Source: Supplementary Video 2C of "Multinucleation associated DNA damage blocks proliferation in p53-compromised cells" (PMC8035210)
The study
The authors disturb mitosis in cultured human RPE1 cells (non-transformed, hTERT-immortalised) with drugs, sort the resulting cells by nuclear shape (normal, misshapen, micronucleated or multinucleated), and compare DNA damage and cell cycle progression between these classes.

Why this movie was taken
It belongs to a live-imaging set with Videos 2A (DMSO control) and 2B (CENP-E inhibitor), which each follow a normal nucleus. The cells here were treated for 16 h with the CENP-E inhibitor GSK923295, which disturbs chromosome alignment and delays mitosis. The drug was washed out and imaging started 10 h later. Panels: p21-GFP (top left; described as a G1 marker), mRuby-PCNA (top right; nuclear foci mark S phase), widefield transmitted light (lower left) and merge (lower right; apparently p21 green, PCNA red, overlap yellow). The printed clock, apparently h:min, runs from 00:00 to 14:00, with 29 frames about 30 min apart; 40x objective. The scale bar is not defined for the movie; the related figure uses 25 µm.

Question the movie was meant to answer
After CENP-E inhibitor washout, what happens over time to nuclear shape, p21-GFP level and PCNA level and pattern in the followed cell?

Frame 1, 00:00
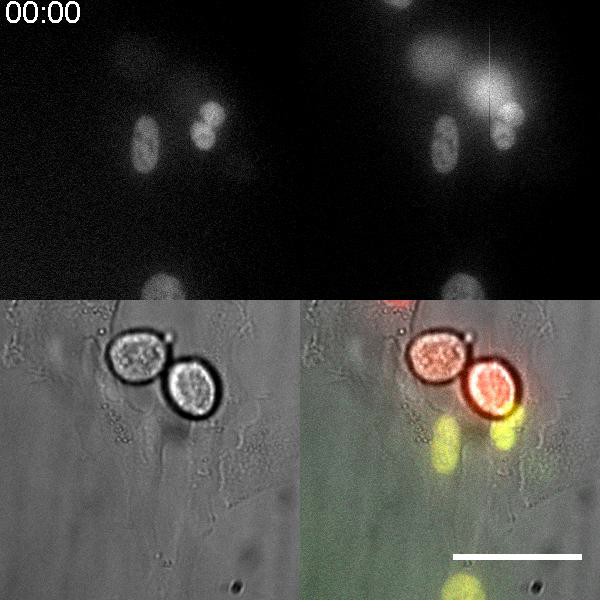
These are RPE1 cells, a non-transformed line in which faulty mitosis can stall the next cycle. CENP-E is the kinesin that carries polar chromosomes to the spindle equator. Inhibiting it leaves chromosomes unaligned and prolongs mitosis, and chromosomes left apart at exit can produce lobed, micronucleated or multiple nuclei. The reporters read out what follows: p21 inhibits CDKs and holds cells in G1 or arrest, and in other work is destroyed as S phase begins, while PCNA gathers into foci at replication sites. The movie asks whether cells with altered nuclei keep p21 or go on to replicate.

Ten hours after washout, the flat cells appear to be in a G1-like, non-replicating state: their nuclei hold both p21-GFP and PCNA, with no clear replication foci. One nucleus is a smooth oval; beside it lie two small, touching bodies, either a deeply lobed nucleus or two nuclei, probably the legacy of a disturbed division. p21 is somewhat brighter there.

Two rounded, refractile cells touch each other, with PCNA spread through the cell body and almost no p21. That fits mitosis or a pair of new daughters, though dying cells round up too; they lie above focus, so their chromosomes cannot be judged.

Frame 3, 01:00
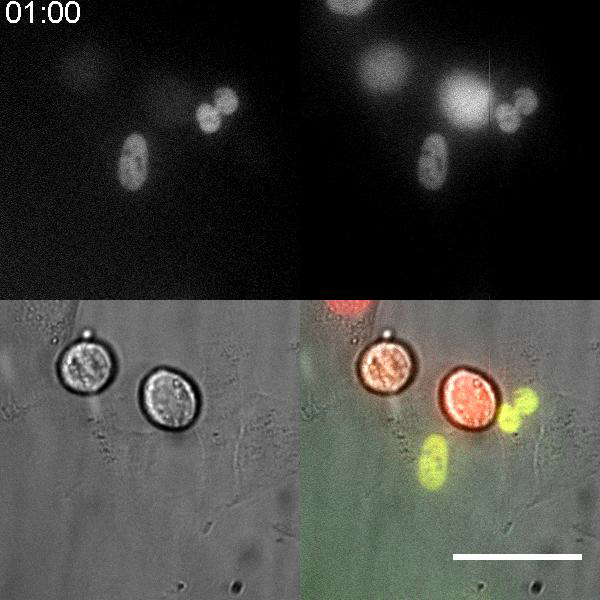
The flat cells stay in their G1-like state. The oval nucleus and the paired bodies keep p21-GFP, and their PCNA is still diffuse around dark, probably nucleolar, gaps, so none shows the foci of replication. A slight rise of p21 relative to PCNA is too small to call, since the rounded cells' glow overlapped the pair earlier. The two bodies turn and travel together, joined at a narrow contact, which favours one cell carrying a divided or deeply lobed nucleus, although two closely attached cells are not excluded.

The rounded cells have moved apart and neither flattens. One now shows a straight band across its middle in transmitted light, probably a metaphase plate, while its PCNA remains spread through the cell, as expected once the nuclear envelope has broken down. This weakens the new-daughters reading. The other has no clear plate, so its stage and health remain uncertain. At the field edge, a nucleus rich in PCNA with little p21 suggests a neighbour past G1.

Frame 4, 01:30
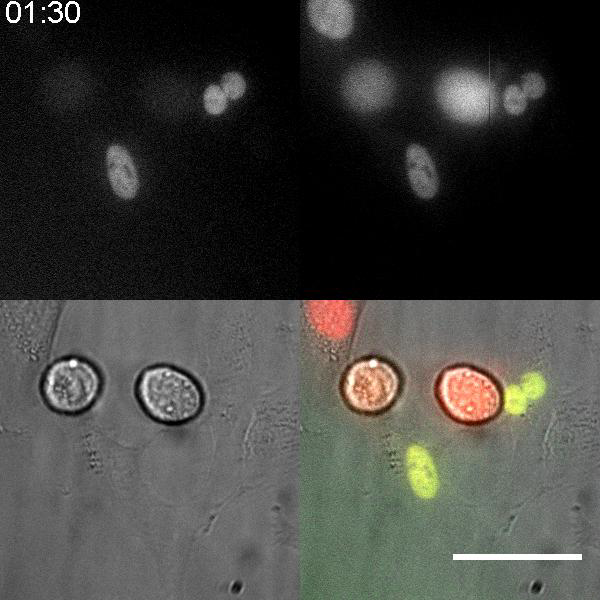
The two rounded cells have now stayed round for at least 90 minutes without dividing, longer than RPE1 mitosis usually takes. The band that suggested a metaphase plate is no longer straight or distinct, and no separating chromosome masses or cleavage furrow replace it. The spindle may have rotated or chromosomes may still be unaligned, with the spindle checkpoint delaying anaphase, but my metaphase reading is now less secure. Dying or detaching cells remain possible. PCNA stays spread through both cell bodies, with p21 barely detectable.

The flat cells hold their G1-like state: the oval nucleus and the paired bodies keep p21-GFP, and PCNA forms no clear foci. The pair again moves as a unit across its narrow contact, so the altered nuclear shape is stable so far.

The neighbour at the edge now shows more of its large, PCNA-rich nucleus, in which p21 is almost absent. That supports a cell beyond p21-high G1. Its PCNA is smooth, whereas S-phase nuclei in the companion movies of this set show obvious foci, so late G1 or G2 fits better than mid S phase.

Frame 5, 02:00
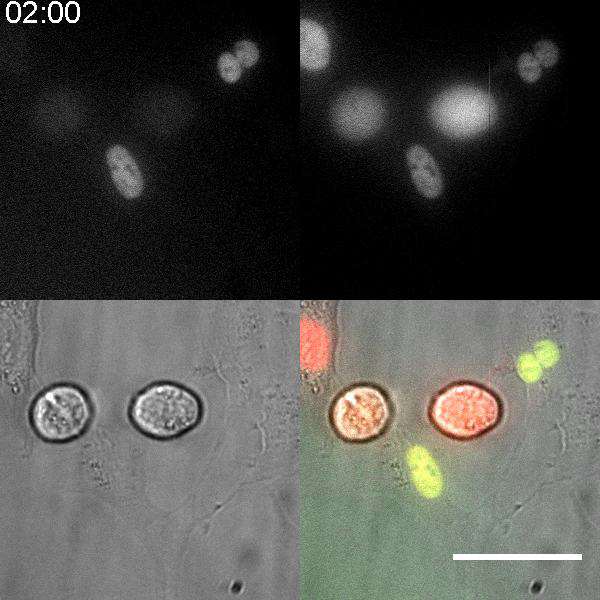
The flat cells remain G1-like, and the clearest change is that the paired nuclear bodies travel about 0.6 of a rounded-cell width in half an hour, away from the rounded cell they had sat beside. They keep the same spacing, orientation and narrow contact, as expected if one migrating cell carries both, probably through cytoskeletal forces on a shared nuclear position. Now clear of the rounded cell's glow, both bodies still show p21-GFP and diffuse PCNA without replication foci, so their G1-like reading does not depend on that overlap. The oval nucleus is unchanged.

The rounded cells have shifted but have neither divided nor flattened after two hours. The lack of a furrow or separated chromosome masses fits a prolonged mitosis, but also loosely attached, failing cells; I see no blebbing or fragmentation that would establish death. The p21-poor, PCNA-rich neighbour is moving out of the field with its PCNA still smooth, so it gives no sign of ongoing S phase.

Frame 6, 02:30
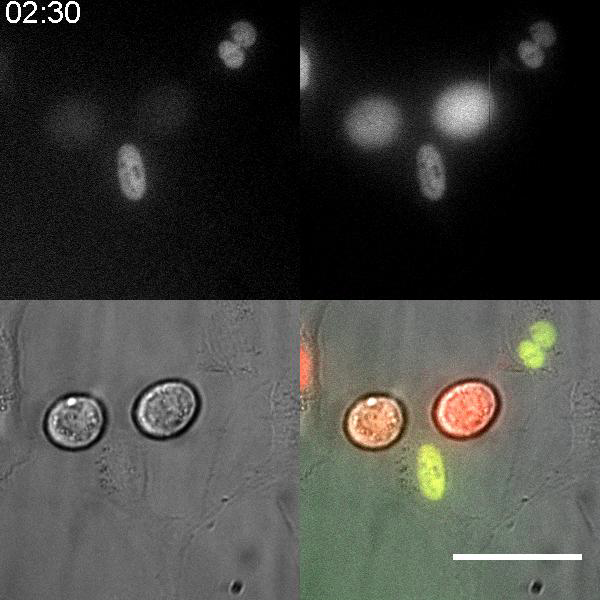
The cell with paired nuclear bodies keeps migrating and stays G1-like. The two bodies travel together and rotate slightly, still joined at their narrow contact, and granular cytoplasm now surrounds both with no visible boundary between them. Fine fibres on the side they are leaving are probably retraction fibres at the cell's rear. Together this strengthens the reading of one cell with a divided or deeply lobed nucleus. Both bodies retain p21-GFP and diffuse PCNA without foci. The farther one is dimmer in both reporters, which suggests a difference in focus or thickness rather than selective loss of p21.

The oval nucleus turns a little but also keeps p21 and shows no replication foci.

The rounded cells neither divide nor flatten. After 2.5 hours with only a brief plate-like band in one cell and no furrow, ordinary mitosis looks less likely; arrested mitosis and poorly attached, failing cells both remain possible. The p21-poor neighbour has almost left the field.

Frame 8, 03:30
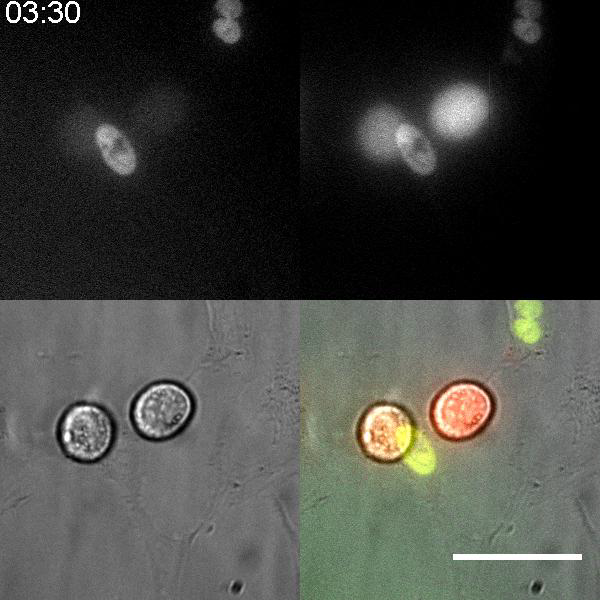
The oval-nucleus cell stays G1-like while its nucleus tilts and moves partly beneath one rounded cell. Its outline stays sharp across the overlap, which places the rounded cell above it. The brighter PCNA at that end is therefore probably added glow from the overlying cell rather than recruitment to DNA. Dark gaps inside the nucleus have become larger and clearer in both p21-GFP and PCNA, as expected for nucleoli that fused or came into better focus. No replication foci appear around them, and p21 persists.

The cell with paired bodies migrates on until one body is partly cut off by the field edge. The bodies still touch and retain p21. Faint PCNA-channel signal trails in the granular region behind them, perhaps reporter in cytoplasmic vesicles or cell remnants.

The rounded cells remain undivided after 3.5 hours. Bright structures inside one appear and vanish without forming a stable plate or furrow, so arrest and failing health remain unresolved. The p21-poor neighbour has left the field.

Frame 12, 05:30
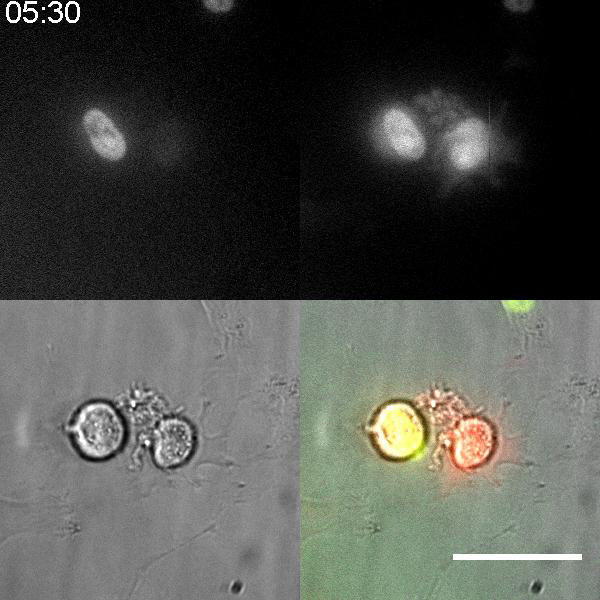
One of the two rounded cells ends its long static phase, changing shape within an hour. It is still a smooth sphere at 04:30, is elongated with a knobbly edge at 05:00, and by 05:30 is a smaller round body with a bubbling lobe and fine, radiating processes, some carrying PCNA. Actomyosin-driven blebbing is the likely cause, although nothing here reports myosin, so the cell was probably not inert. It may be leaving mitosis and respreading, with or without an uneven division, or starting apoptosis. PCNA now has a brighter patch within the body, perhaps a re-forming nucleus or just thicker cytoplasm; p21 remains barely detectable. I see no clean furrow or paired nuclei.

The other rounded cell stays round, with only a small spike at its edge. The oval nucleus now lies almost wholly beneath it, so its brighter PCNA is confounded by the overlying glow; p21 persists and foci are not evident, so I still read G1.

The paired-nucleus cell has nearly left; the remaining body keeps p21.

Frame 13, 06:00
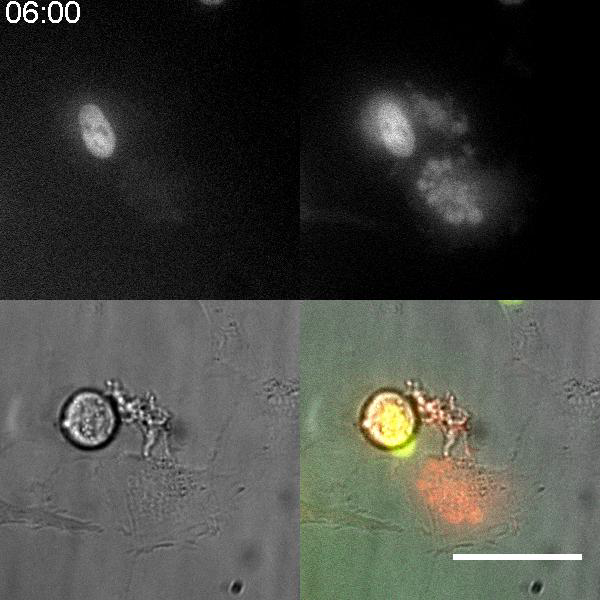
The second rounded cell has left its rounded state and respread within 30 minutes. A thin, granular cell now lies beside its former position, with PCNA concentrated in a large cluster of many touching, rounded lobes. This is the expected result when nuclear envelopes re-form around scattered chromosomes and import PCNA, so it favours exit from a long, faulty mitosis over apoptosis. I see no sister nucleus, and the cluster is larger than the oval nucleus, so the cell probably slipped out of mitosis undivided and polyploid. A very uneven division remains possible.

The bubbling lobe stays behind as a string of vesicles carrying PCNA, linked by thin strands to the respread cell, probably shed cytoplasm or a failed daughter. The lobes are nuclear compartments, not replication foci, and p21 is barely detectable, as might be expected so soon after exit.

The other cell remains round, and the oval nucleus beneath it keeps p21.

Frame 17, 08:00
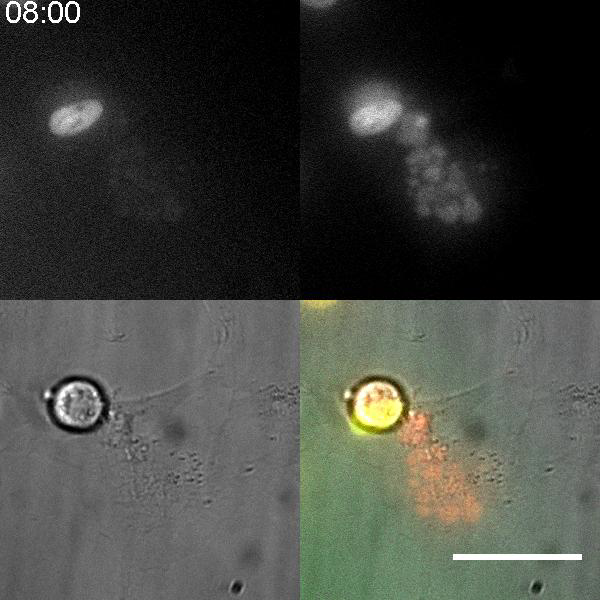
The respread cell settles into interphase with its nucleus still broken into many compartments, which strengthens the reading of exit from a faulty mitosis. The lobes persist for two hours without fusing and stand out more clearly as the PCNA haze around them fades, probably through nuclear import and flattening of the cell. PCNA fills each lobe without replication foci. The faint p21-GFP over the cluster is no stronger than at 06:00. It has only lost its haze and begun to outline the lobes, so G1 accumulation of p21 has not clearly started.

The string of vesicles was not simply left behind. It gathers into two PCNA-bearing balls by 07:00, then one flattened body touching the cluster by 08:00, so the cell is probably retracting or resorbing its blebs. A brighter spot inside could be a small nucleus, so a tiny, unequal daughter is not excluded.

The oval nucleus swings through a large angle after 07:00 while keeping p21 and showing no foci. It shifts together with the rounded cell, which still has not divided at eight hours.

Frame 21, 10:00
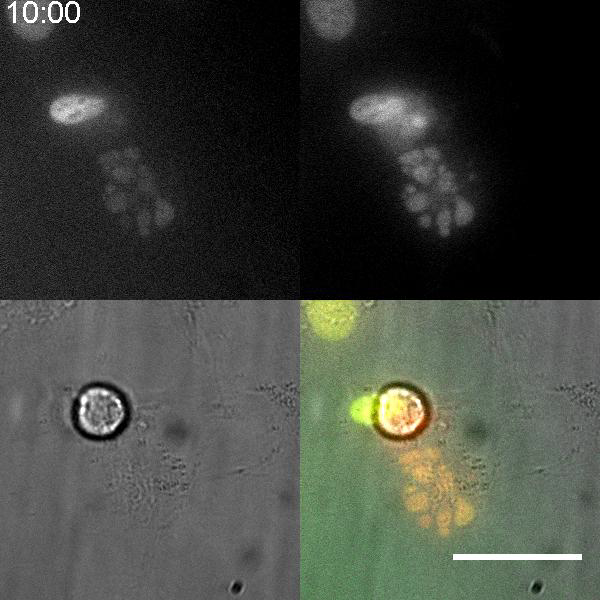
The respread cell is building up p21 in its fragmented nucleus, which points to a G1-like state rather than entry into S phase. p21-GFP, near background at 08:00, rises gradually from about 08:30, and by 10:00 it has doubled and marks the same lobes as PCNA. Most lobes therefore seem to have envelopes able to import and retain both proteins. They have become sharper and more separate without fusing, and PCNA shows no replication foci inside them. A tiny PCNA-bearing body, probably a micronucleus, now lies apart from the cluster with almost no p21. The rise probably reflects p53-driven p21 synthesis: in other RPE1 work, more than 60–90 minutes in mitosis arrests the next G1 (PMC11821534). Ordinary G1 accumulation could look similar, since a p21 burst also follows unperturbed mitosis (PMC5364389).

The vesicle-derived body shrinks to a PCNA-bright spot that the rounded cell partly covers. It gains no clear p21, so a small daughter nucleus now looks less likely.

The oval nucleus is emerging from beneath the rounded cell, and its exposed end has p21 with modest, smooth PCNA, confirming that the extra PCNA was overlying glow. A p21-positive neighbour enters the field. The rounded cell remains undivided.

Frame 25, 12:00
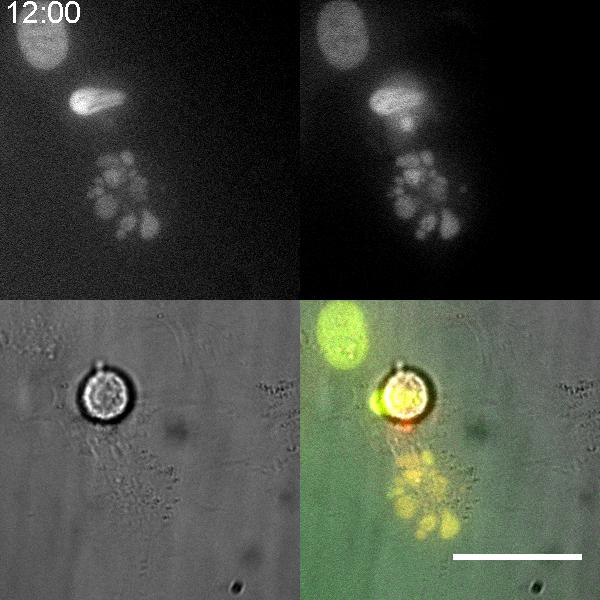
The respread cell keeps accumulating p21 in its fragmented nucleus and moves further into a G1-like state, six hours after leaving mitosis. p21-GFP climbs steadily in the lobes while PCNA stays roughly level and smooth, so the ratio shifts toward p21 with no replication foci. The lobes do not fuse. Instead, a few drift away from the main group by 11:00, as expected if they are separate nuclei or loosely connected lobes carried by the cytoskeleton.

The neighbour now brings a smooth, normal-shaped nucleus into view, and its p21 also rises relative to PCNA. Rising p21 is therefore not specific to fragmented nuclei here; ordinary G1, damage or imaging stress could contribute.

The other oval nucleus narrows at one end by 12:00, probably tilting or being squeezed near the overlying rounded cell, so its brighter p21 end may reflect thickness. The rounded cell remains undivided at 12 hours, with a small bleb now at its edge, and the PCNA-bright remnant beside it still gains no clear p21.

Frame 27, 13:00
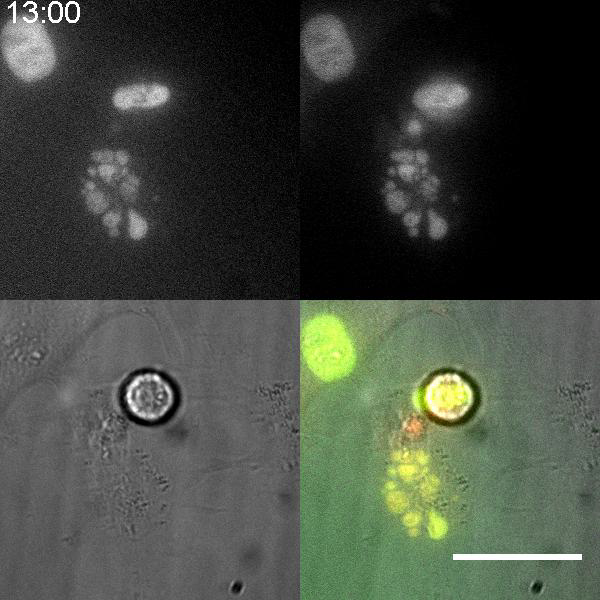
The respread cell goes deeper into its p21-high, G1-like state: p21-GFP keeps climbing across the lobes while PCNA stays smooth, without replication foci. The lobes move as a loose group and do not fuse. A large lobe at one end of the cluster, already ahead since 10:00, widens its lead to a p21-to-PCNA ratio about 30% above the typical lobe, which suggests that lobes differ in import or retention. In other work, nuclear fragments often have uneven pore assembly, but p21 loading here still looks largely shared.

The PCNA-bright remnant stays with this cell's granular cytoplasm as the rounded cell moves off, so it probably belongs to the respread cell. Now exposed, it still lacks clear p21, again arguing against a functional daughter nucleus.

The oval nucleus and rounded cell travel together by about three-quarters of the rounded cell's width, probably because a migrating flat cell carries the rounded one on top. The nucleus's tapered, p21-bright end evens out, supporting a passing tilt or squeeze. The smooth-nucleus neighbour's p21 also rises, but its PCNA now climbs almost as fast. The rounded cell remains undivided, and its bleb is gone.

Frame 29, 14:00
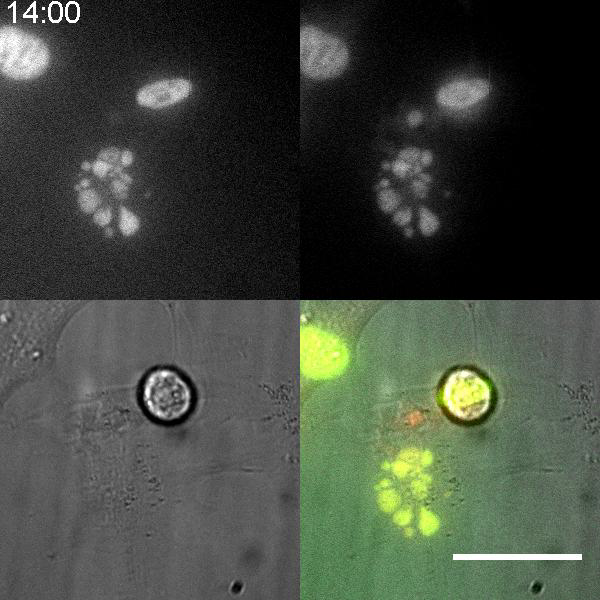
The respread cell ends the movie in a p21-high, G1-like state, eight hours after leaving mitosis. p21-GFP rises again in nearly all lobes while PCNA stays smooth, without replication foci. Most lobes now reach the p21-to-PCNA ratio that the leading large lobe had at 13:00. That lobe is still about 15% ahead, so it probably loads p21 faster rather than being the only competent one. A tiny lobe beside it lags a little, perhaps through weak import or retention. The small body detached from the cluster, probably a micronucleus, now also holds p21 almost level with its PCNA, so even a fragment lying apart imports or retains it. p21 blocks CDK2, so continued accumulation makes S-phase entry less likely, but eight hours is too short to tell lasting arrest from a long G1.

The lobes shift slightly without fusing, so the nucleus stays fragmented. The PCNA-bright remnant, now well clear of the rounded cell, still lacks clear p21, consistent with retained cytoplasmic material.

The smooth-nucleus neighbour also stays p21-high without foci as it turns and moves partly out of view. The oval nucleus and rounded cell travel together again, the former p21-positive and the latter still undivided after 14 hours, its fate unresolved.

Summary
CENP-E carries polar chromosomes to the spindle equator; without it, mitosis stalls and chromosomes may be enclosed separately at exit. Nuclear p21 and PCNA then report whether a cell stays G1-like or replicates. Here one rounded, p21-poor cell, with PCNA spread throughout, stayed undivided until 04:30. It blebbed at 05:00–05:30 and by 06:00 had respread with PCNA in a cluster of many nuclear lobes and no evident sister. This fits exit from a long, faulty mitosis, probably without division; the only plate-like band, at 00:30–01:00, was in the other rounded cell. The drug had been gone for ten hours, and in HeLa cells alignment and anaphase recover within 30 minutes of washout (PMC4673239), so lingering CENP-E inhibition alone may not explain the delay. The lobes never fused. p21 was near background until about 08:00, rose from about 08:30, and marked most lobes strongly by 14:00, while PCNA stayed smooth. p21 blocks CDK2, and RPE1 cells held in mitosis beyond 60–90 minutes tend to arrest in the next G1 through p53 (PMC11821534), so the cell probably remained in G1 or began arresting. Flat cells with oval, paired or smooth nuclei stayed p21-positive without replication foci while in view. A second rounded cell never divided, and its fate is unknown.

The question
The movie answers this partly. If the followed cell is the one that respreads, its nucleus goes from no visible envelope (00:00–04:30) to a fragmented, multilobed state (06:00) that persists to 14:00. p21-GFP goes from barely detectable (05:30–08:00) to clear (10:00) and high (14:00), about eightfold between 08:00 and 14:00 above a background that itself doubles. PCNA goes from cell-wide to filling the lobes; its mean there rises only about half, as the lobes compact, and forms no replication foci. Companion movies 2A and 2B resolve such foci in smooth, p21-poor nuclei, so I read no S phase here. Eight hours after exit cannot separate arrest from a long G1. One cell cannot show that fragmentation causes the p21 rise, especially as the smooth-nucleus neighbour's p21 also rises (10:00–14:00).

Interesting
1. The lobes load p21 at different rates: one large lobe leads from 10:00 and is still about 15% ahead at 14:00, while a tiny one lags. A small detached body, probably a micronucleus, gains p21 on nearly the same course. Lobes may differ in pore number or envelope integrity. Confidence is moderate, since thickness and focus matter. Test with an NLS import reporter, FRAP and nucleoporin staining.

2. A PCNA-bright remnant, derived from the blebs, persists beside the cluster to 14:00 with little or no p21. It could be retained cytoplasm or a defective micronucleus. That it differs from the lobes is fairly sure; its identity is not. Test with a DNA dye, lamin B1 and cGAS staining.

3. p21 also rises in the smooth-nucleus neighbour, outpacing PCNA until about 12:30 and in step with it afterwards. The oval nucleus brightens too, but largely in both reporters, so its gain may be focus or overlying glow. Light stress, drug-induced damage or ordinary G1 could raise p21 regardless of nuclear shape. The neighbour's rise is fairly sure, the cause unknown. Test with matched DMSO cells, reduced illumination, p53 knockout and γH2AX staining.

